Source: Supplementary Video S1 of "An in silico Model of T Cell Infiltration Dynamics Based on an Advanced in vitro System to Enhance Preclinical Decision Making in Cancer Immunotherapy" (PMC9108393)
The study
The authors build a human gut-on-a-chip in a three-channel microfluidic plate (Mimetas Organoplate), image it live under different T cell bispecific antibodies (TCBs), and fit a mathematical model to the cell positions.

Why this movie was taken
It is the example well for the TCB D66-ESK, which targets HLA-A2-expressing cells; the control TCB, DP47, binds only CD3 and is not shown. Top channel: intestinal epithelial tube (Caco-2 in the methods). Middle channel: collagen-based matrix with M1 macrophages, about 350 µm across. Bottom channel: peripheral blood mononuclear cells (PBMCs) from the same pool as the macrophages, added with the TCB. Red: Cell Tracker, labelling PBMCs. Green: caspase 3/7 reagent, reporting apoptosis. The broad green bars outside the channels are not explained. Single panel, 5X objective; the methods give a 14-plane z-stack, maximum projection, one image every 2 h. No clock or scale bar is visible in the first and last frames; the exact start is not stated.

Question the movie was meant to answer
How do the red and green signals in the three channels change over time with this TCB?

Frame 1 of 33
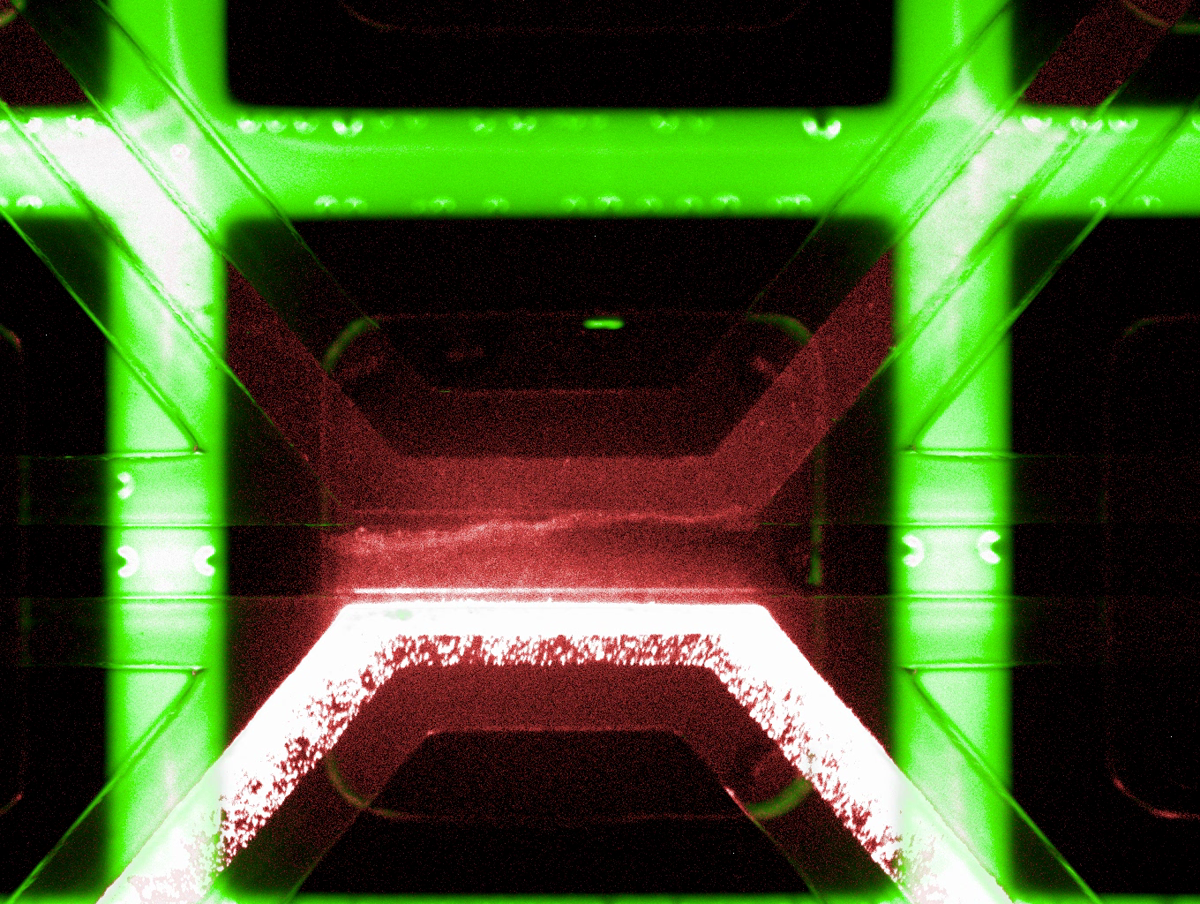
This chip sets up a gut wall under immune attack: an epithelial tube of Caco-2 cells borders a collagen matrix holding M1 macrophages, and PBMCs fill the channel beyond. Epithelium normally forms a tight barrier, while T cells among the PBMCs must crawl through collagen to reach it. The TCB should bridge CD3 on T cells to HLA-A2 on target cells, forming a synapse that triggers activation and killing by perforin and granzymes, whatever the T cell's own specificity. Caspase 3/7 activity would report the resulting apoptosis. Macrophages could supply chemokines, or become targets too if their donor carries HLA-A2, which is not stated.

At this point the immune cells have yet to invade. Cell Tracker-labelled PBMCs are confined to their own channel, packed densely against the matrix edge and sparser as separate clumps on the far side, probably settled there during loading. No clearly resolved labelled cells appear in the collagen or epithelial tube; the diffuse matrix signal is probably glare from the PBMC mass. The epithelium shows no distinct caspase signal apart from one small bright body at the far end of its right arm, a dead cell or debris, so widespread apoptosis has not begun. The PBMC band is saturated, so its own death cannot be judged. A wavy line near the matrix–tube border may mark the epithelium's basal edge or the gel front.

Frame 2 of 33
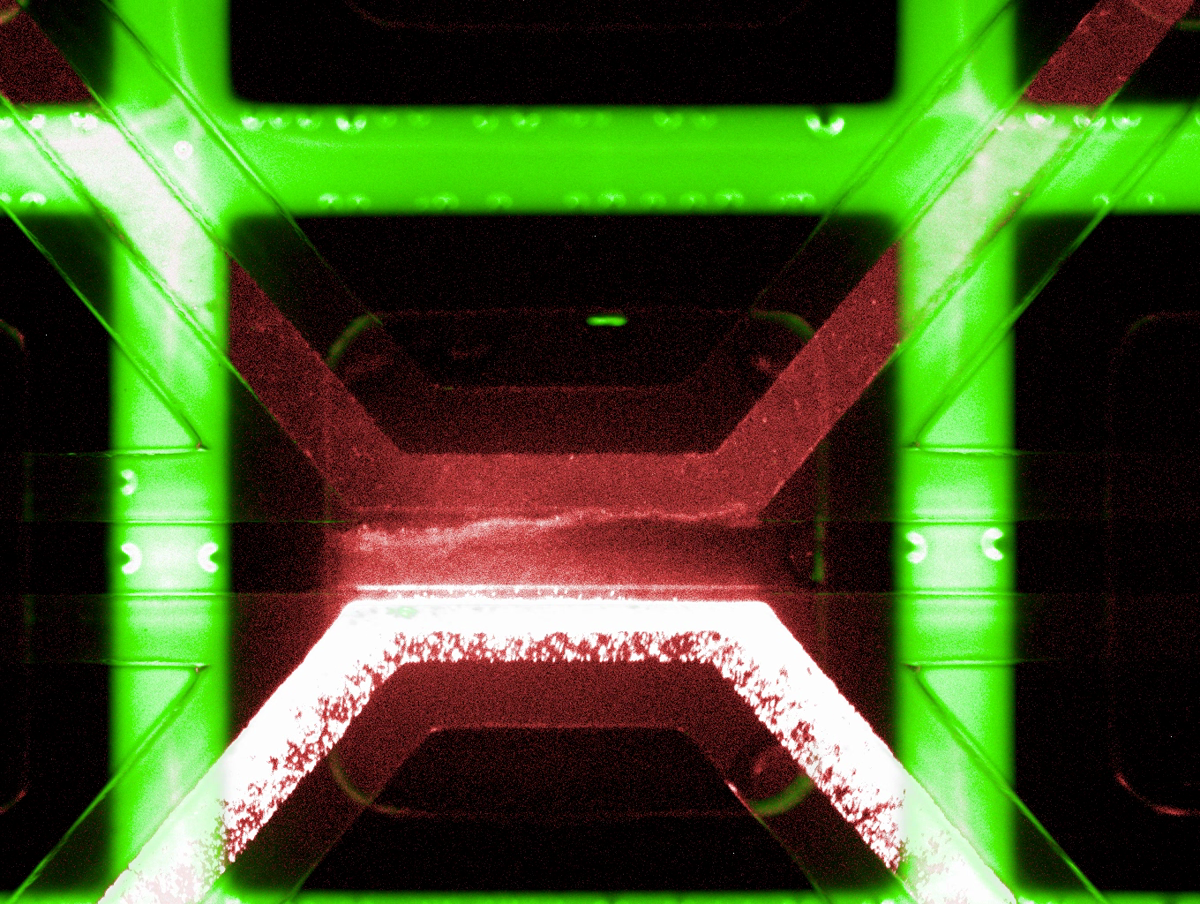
The immune cells are still at the start of their task: over this interval, about 2 h, the PBMCs stay massed in their channel, with no clear front of labelled cells entering the collagen. Only a few specks sit just beyond the matrix edge, too few to call invasion. T cells would first have to spread out from the pellet, polarise and find paths between collagen fibres; TCB-driven activation also usually takes hours to build.

The clearest change is in the epithelial tube, where the diffuse Cell Tracker-channel signal rises and small, faint specks appear, including along its side arms. Because this rise follows the tube walls, glare alone does not explain it well; free dye leaking from PBMCs and taken up by Caco-2 cells is one possibility, autofluorescence another. The specks could be dye-bearing debris or a few early immune cells.

Apart from the lone body at the far end of the right arm, the epithelium still shows no distinct caspase 3/7 signal, so killing on a detectable scale has not begun.

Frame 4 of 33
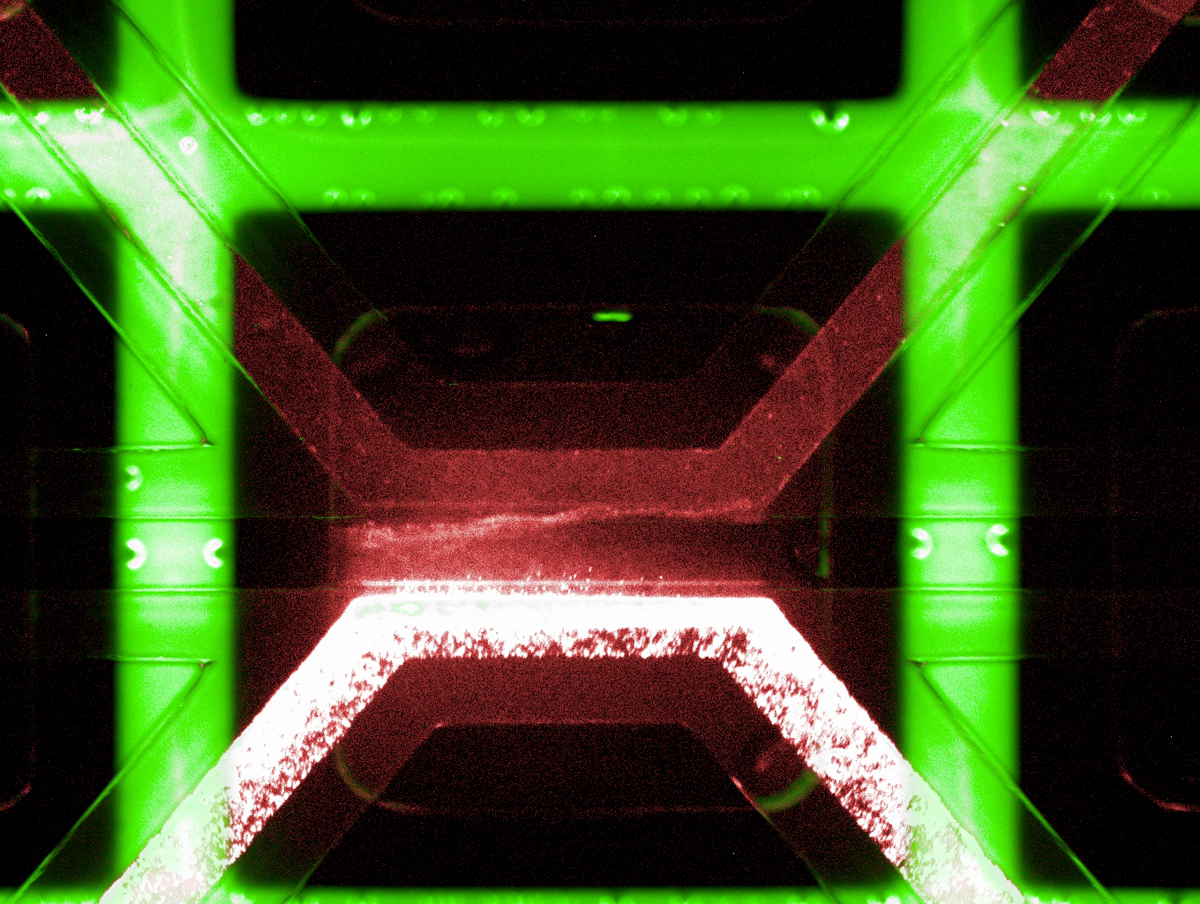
PBMCs have now begun entering the collagen. Labelled cells that were only a few specks at the matrix edge now stand out as a sparse fringe along it, first visible midway through the interval and somewhat denser now. They remain in the part of the matrix nearest their own channel, well short of the epithelium. This scattered entry fits individual T cells polarising and squeezing between fibres better than the whole pellet being pushed in. Macrophage chemokines might attract them, but random crawling away from a crowded source would look similar this early.

Within their channel, PBMCs regroup into coarser clumps and spread across the side arms, so the cells are mobile; TCB-mediated contacts may contribute, but ordinary aggregation could too.

The epithelium shows one tiny caspase 3/7-positive spot in the near part of its right arm and a second small body at that arm's far end, possibly single dying cells or debris, and no widespread apoptosis. Its diffuse Cell Tracker-channel signal has dipped slightly, weakening my earlier suggestion of progressive dye uptake.

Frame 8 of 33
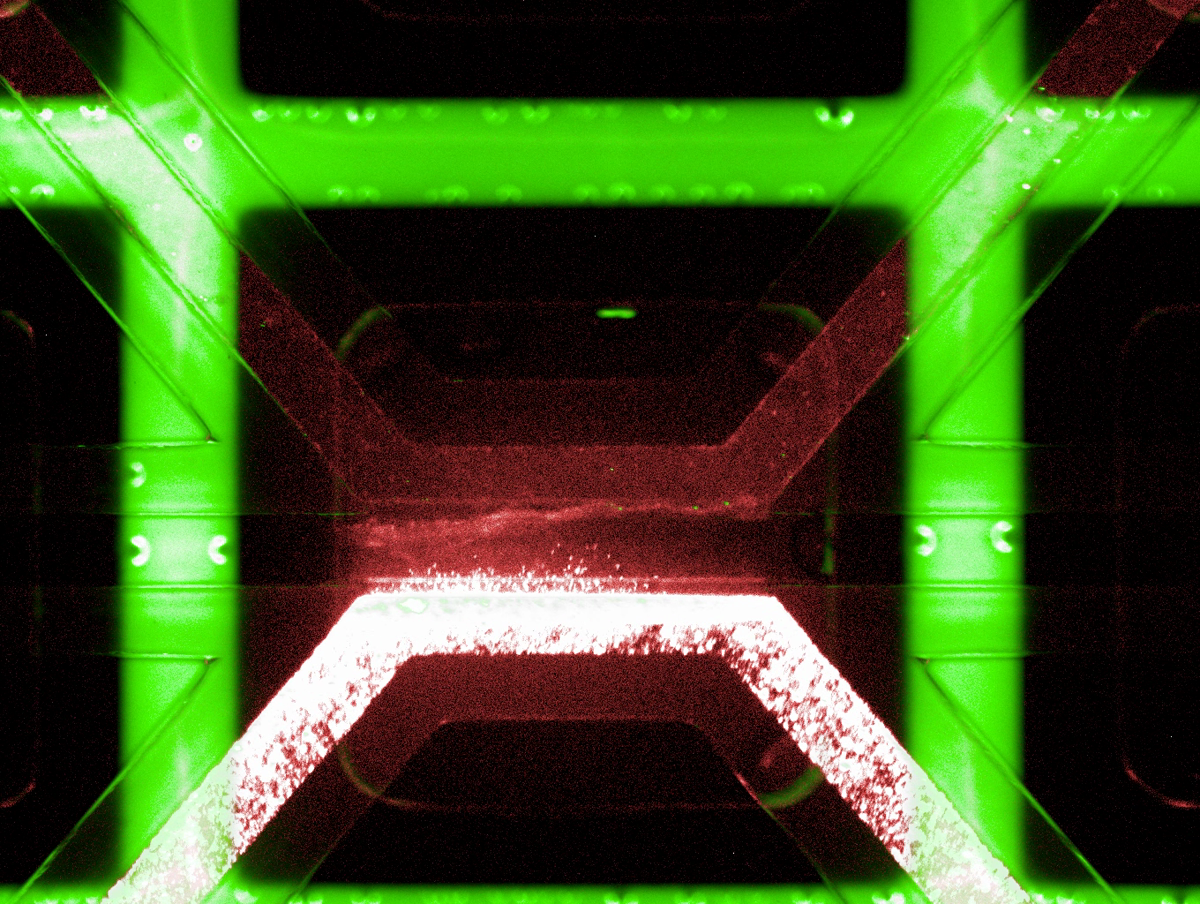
PBMCs are now migrating into the collagen as a loose, widening front. Over roughly 8 h, the fringe thickens gradually and scattered leading cells reach about halfway to the epithelium. Their net advance, roughly 150 µm, is far slower than the several µm/min at which T cells crawl in collagen in other work (PMC2276041), so they probably turn and pause often. Directed attraction by macrophages and random spreading both remain possible. Entry is stronger along the left and middle of the border than at its right end, perhaps because of local gel structure or cell supply.

The epithelium gains a few tiny caspase 3/7-positive spots in the main tube, near its basal edge and in the near part of the arms. A few brighter positive bodies also collect at the far end of the right arm, beside the first ones, and stay lit from frame to frame. Apoptosis may therefore be starting at isolated sites. No labelled front has reached any of them; ordinary Caco-2 turnover, diffusing cytokines or unresolved early T cells could explain them, and they cannot yet be credited to TCB killing.

The tube's diffuse Cell Tracker-channel signal keeps fading, further against steady dye uptake.

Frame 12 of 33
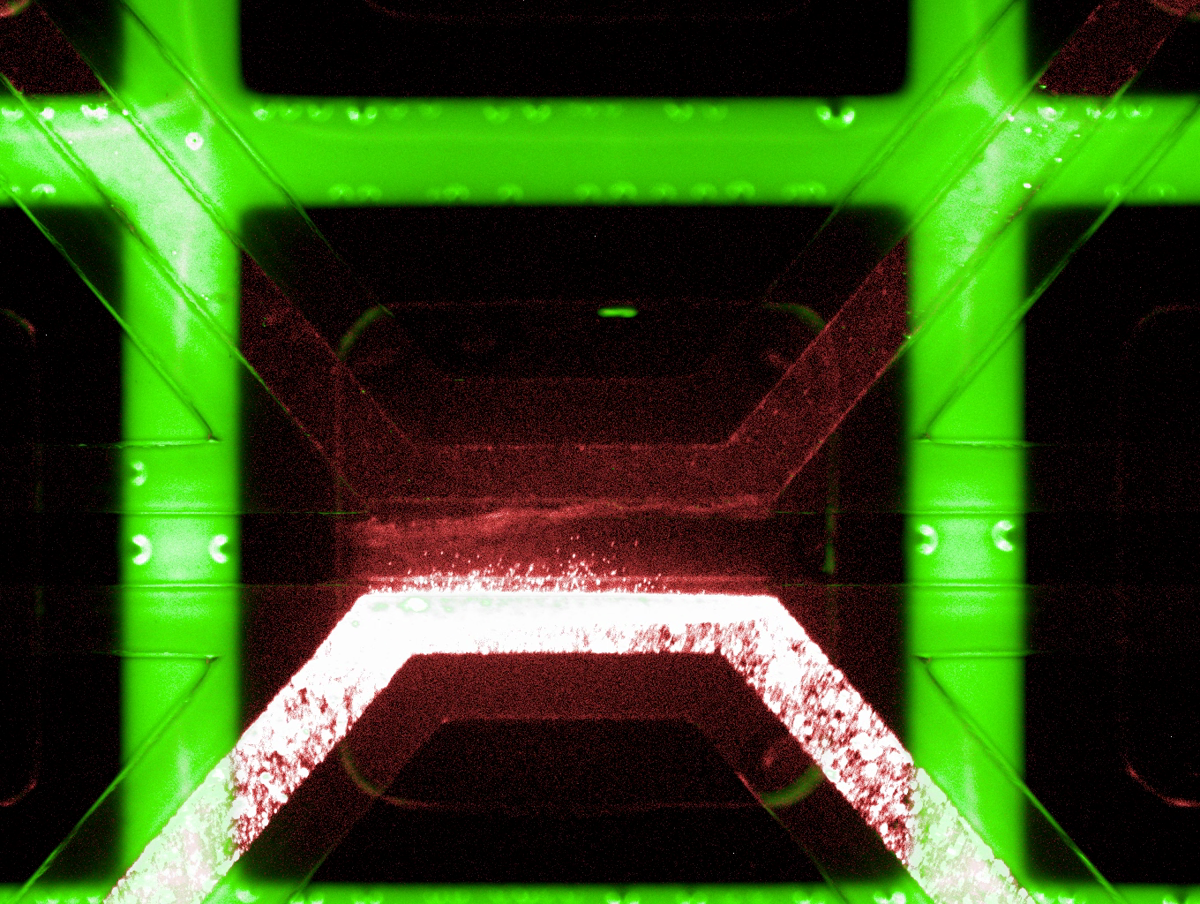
The PBMC invasion has nearly stalled in depth over these 8 h or so, although its base fills up. Resolved labelled cells in the matrix roughly double, mostly close to the entry border near the left and middle, but the leaders still lie about halfway to the epithelium, as they did at the start. At 2 h sampling, individual cells could still be crawling back and forth without net gain. Dense collagen, or contacts with macrophages that hold T cells in place, could explain the pause. If those macrophages carry HLA-A2, TCB-bridged synapses would be one such stop signal, but this is a guess.

The epithelium behaves differently in two places. In the main tube, the few caspase 3/7-positive spots along its basal edge fade one after another and are essentially gone now, so they were probably isolated dying cells later broken down or shed, though reagent bleaching could contribute. At the far end of the right arm, by contrast, the earlier positive bodies persist and several new ones join them, so apoptosis is slowly building there. This outer arm lies well away from the gel-facing stretch of tube, and no labelled front has reached it, so contact killing by cells crossing the collagen does not easily explain these deaths. Bright haze over the far left arm hides any equivalent there.

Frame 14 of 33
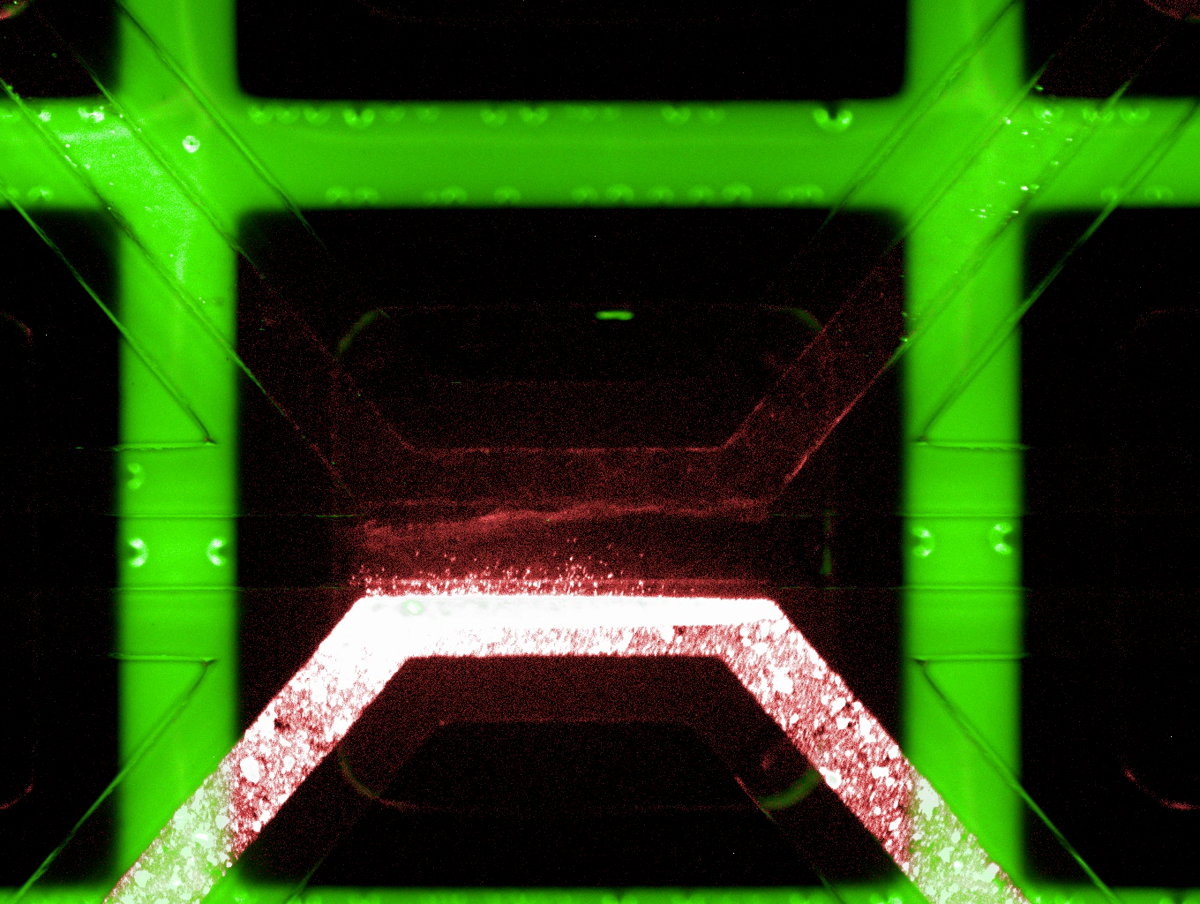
The PBMCs regroup within their own channel, where they gather into compact, rounded clusters in both side arms, while the gaps in the looser network fill with dimmer cells. Activated T cells commonly aggregate through LFA-1 and ICAM-1 at about this stage, roughly a day into imaging, so TCB-driven activation is a plausible cause, particularly if HLA-A2-positive PBMCs serve as targets. Ordinary clumping remains possible. The clusters stand out abruptly in the last 2 h or so, but the whole field dims at that moment, including cell-free plate, so this sharpening is at least partly optical and does not date a sudden activation.

Invasion remains stalled in depth: the leading cells in the collagen are still about halfway to the epithelium. More labelled cells are resolved near the entry border, with a new group at its left end, so recruitment continues even though the front does not move.

The main epithelial tube stays almost free of caspase 3/7 signal, but the far end of the right arm gains a small group of positive cells within this interval, adding to the bodies already there. A few also become visible in the far left arm, where the dimming lifts a haze that could have hidden earlier ones. Epithelial apoptosis is therefore spreading slowly in the outer arms while the gel-facing wall remains intact.

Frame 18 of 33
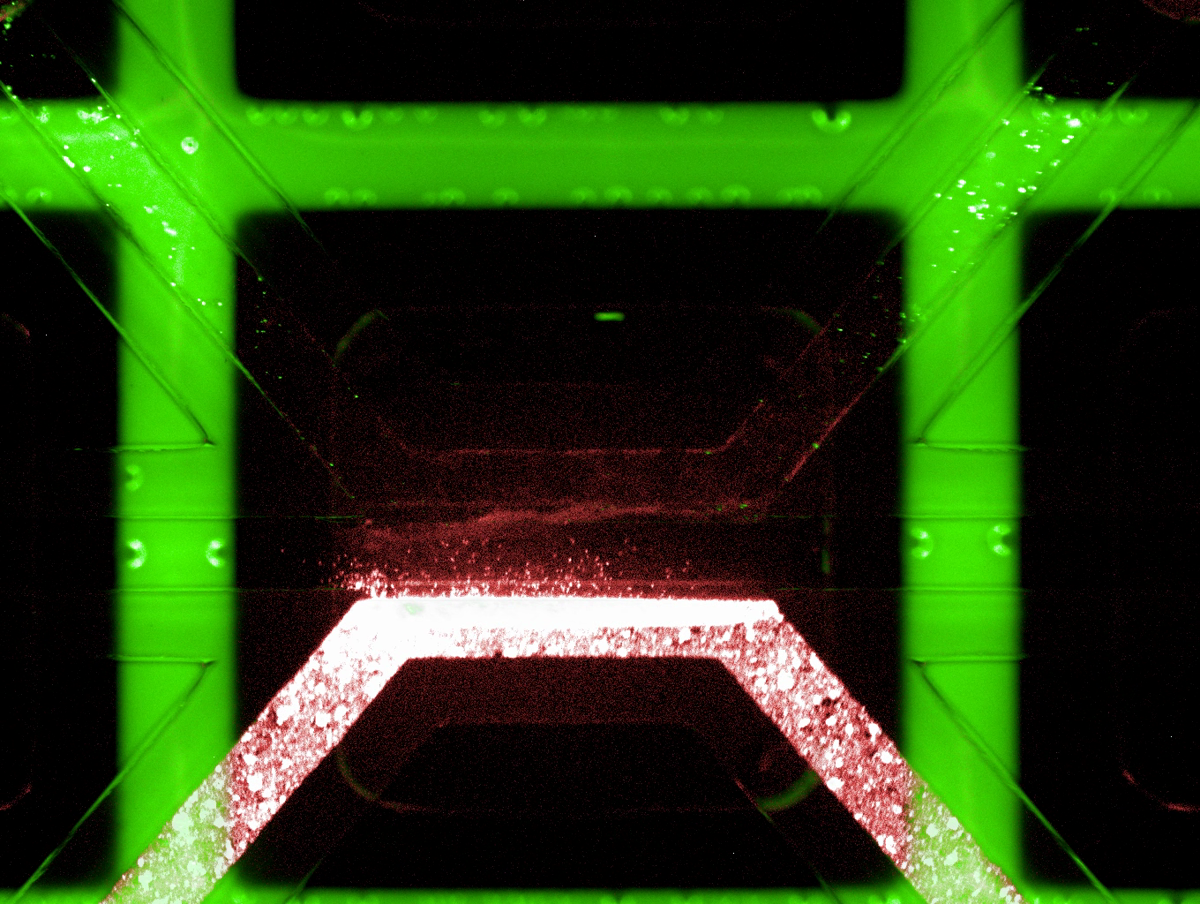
The epithelium's apoptosis, until now confined mainly to the far ends of the side arms, has become a sustained, spreading wave. Over about 8 h, caspase 3/7-positive spots multiply in both side arms of the tube, denser in the right, and advance down the arms; by the end a few dot the tube's right corner and basal edge.

These outer arms lie away from the invading PBMCs, and no labelled cells are resolved beside the dying ones, so contact killing by T cells that crossed the collagen fits poorly. T cell cytokines could contribute: TNF and IFN-γ together kill human intestinal epithelial cells in other work (PMC8459343). Nutrient stress or poorly attached Caco-2 cells near the inlets could do so too. Unlabelled or dye-diluted T cells remain possible; without DP47, TCB dependence is untested.

PBMCs meanwhile gather densely at the left end of the matrix border, and a few spread sideways past it. Others scatter farther right, but most still remain within the nearer half of the collagen, so invasion broadens more than it deepens.

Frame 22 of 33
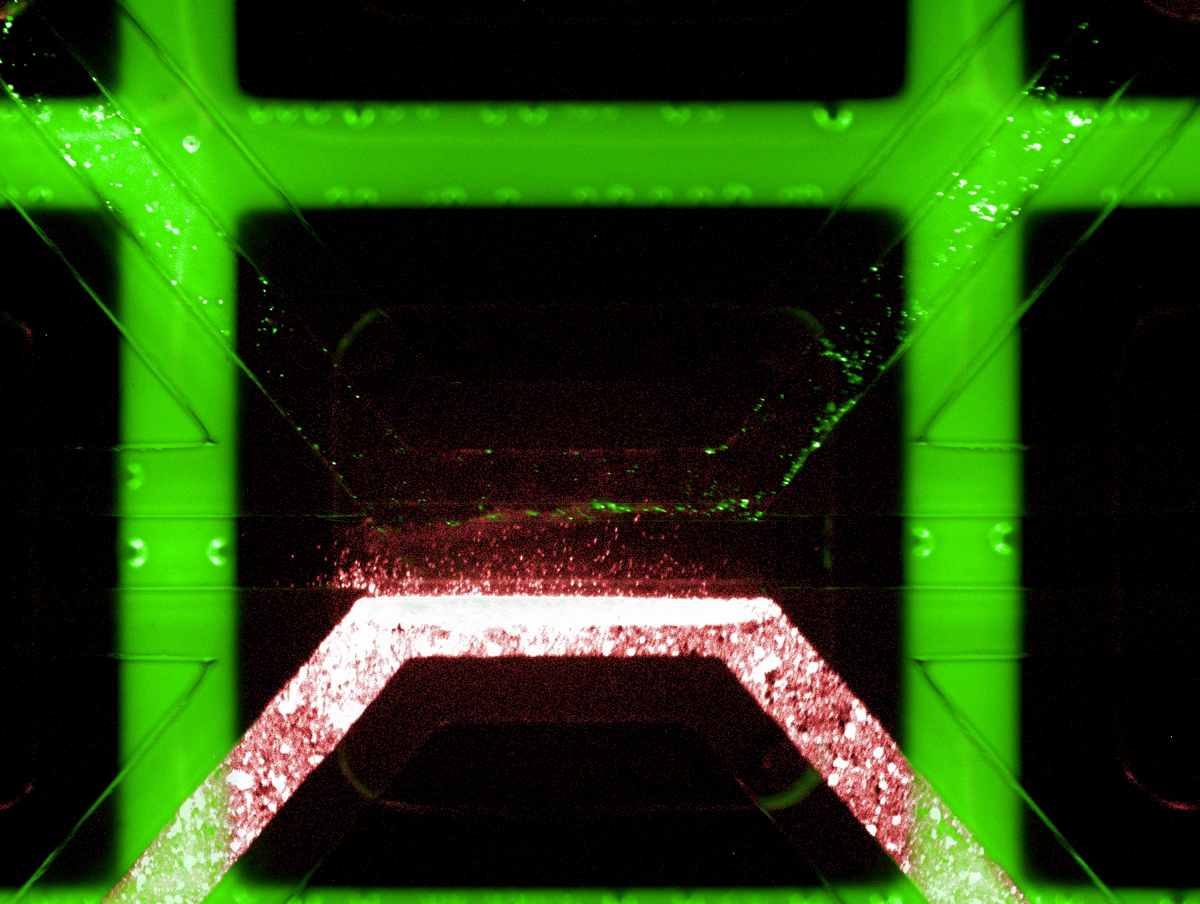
The epithelium's apoptosis has now spread from the side arms into the main tube, running along the wall that faces the collagen. Over about 8 h, caspase 3/7-positive cells appear first at the right corner, then progressively leftward along the wavy line, while the lower right arm wall fills too. Earlier spots largely persist as new ones join, unlike the early spots in the main tube, which faded. At its left end the wavy line dips into the gel, and the first blurred positive bodies follow it there. This pattern strengthens the reading of that line as the epithelium's basal edge.

PBMC invasion has also resumed in depth: more labelled cells scatter through the matrix, about three times as many now lie beyond its midpoint, and in the last 2–4 h a few leaders near the middle come close to the dying wall. Contact killing is therefore now possible there, but death began on the right, where few labelled cells lie in the matrix. Cytokines such as TNF and IFN-γ, or unseen dye-diluted T cells, could account for that lead. Dying epithelium might in turn release chemoattractants, but the timing alone cannot show this.

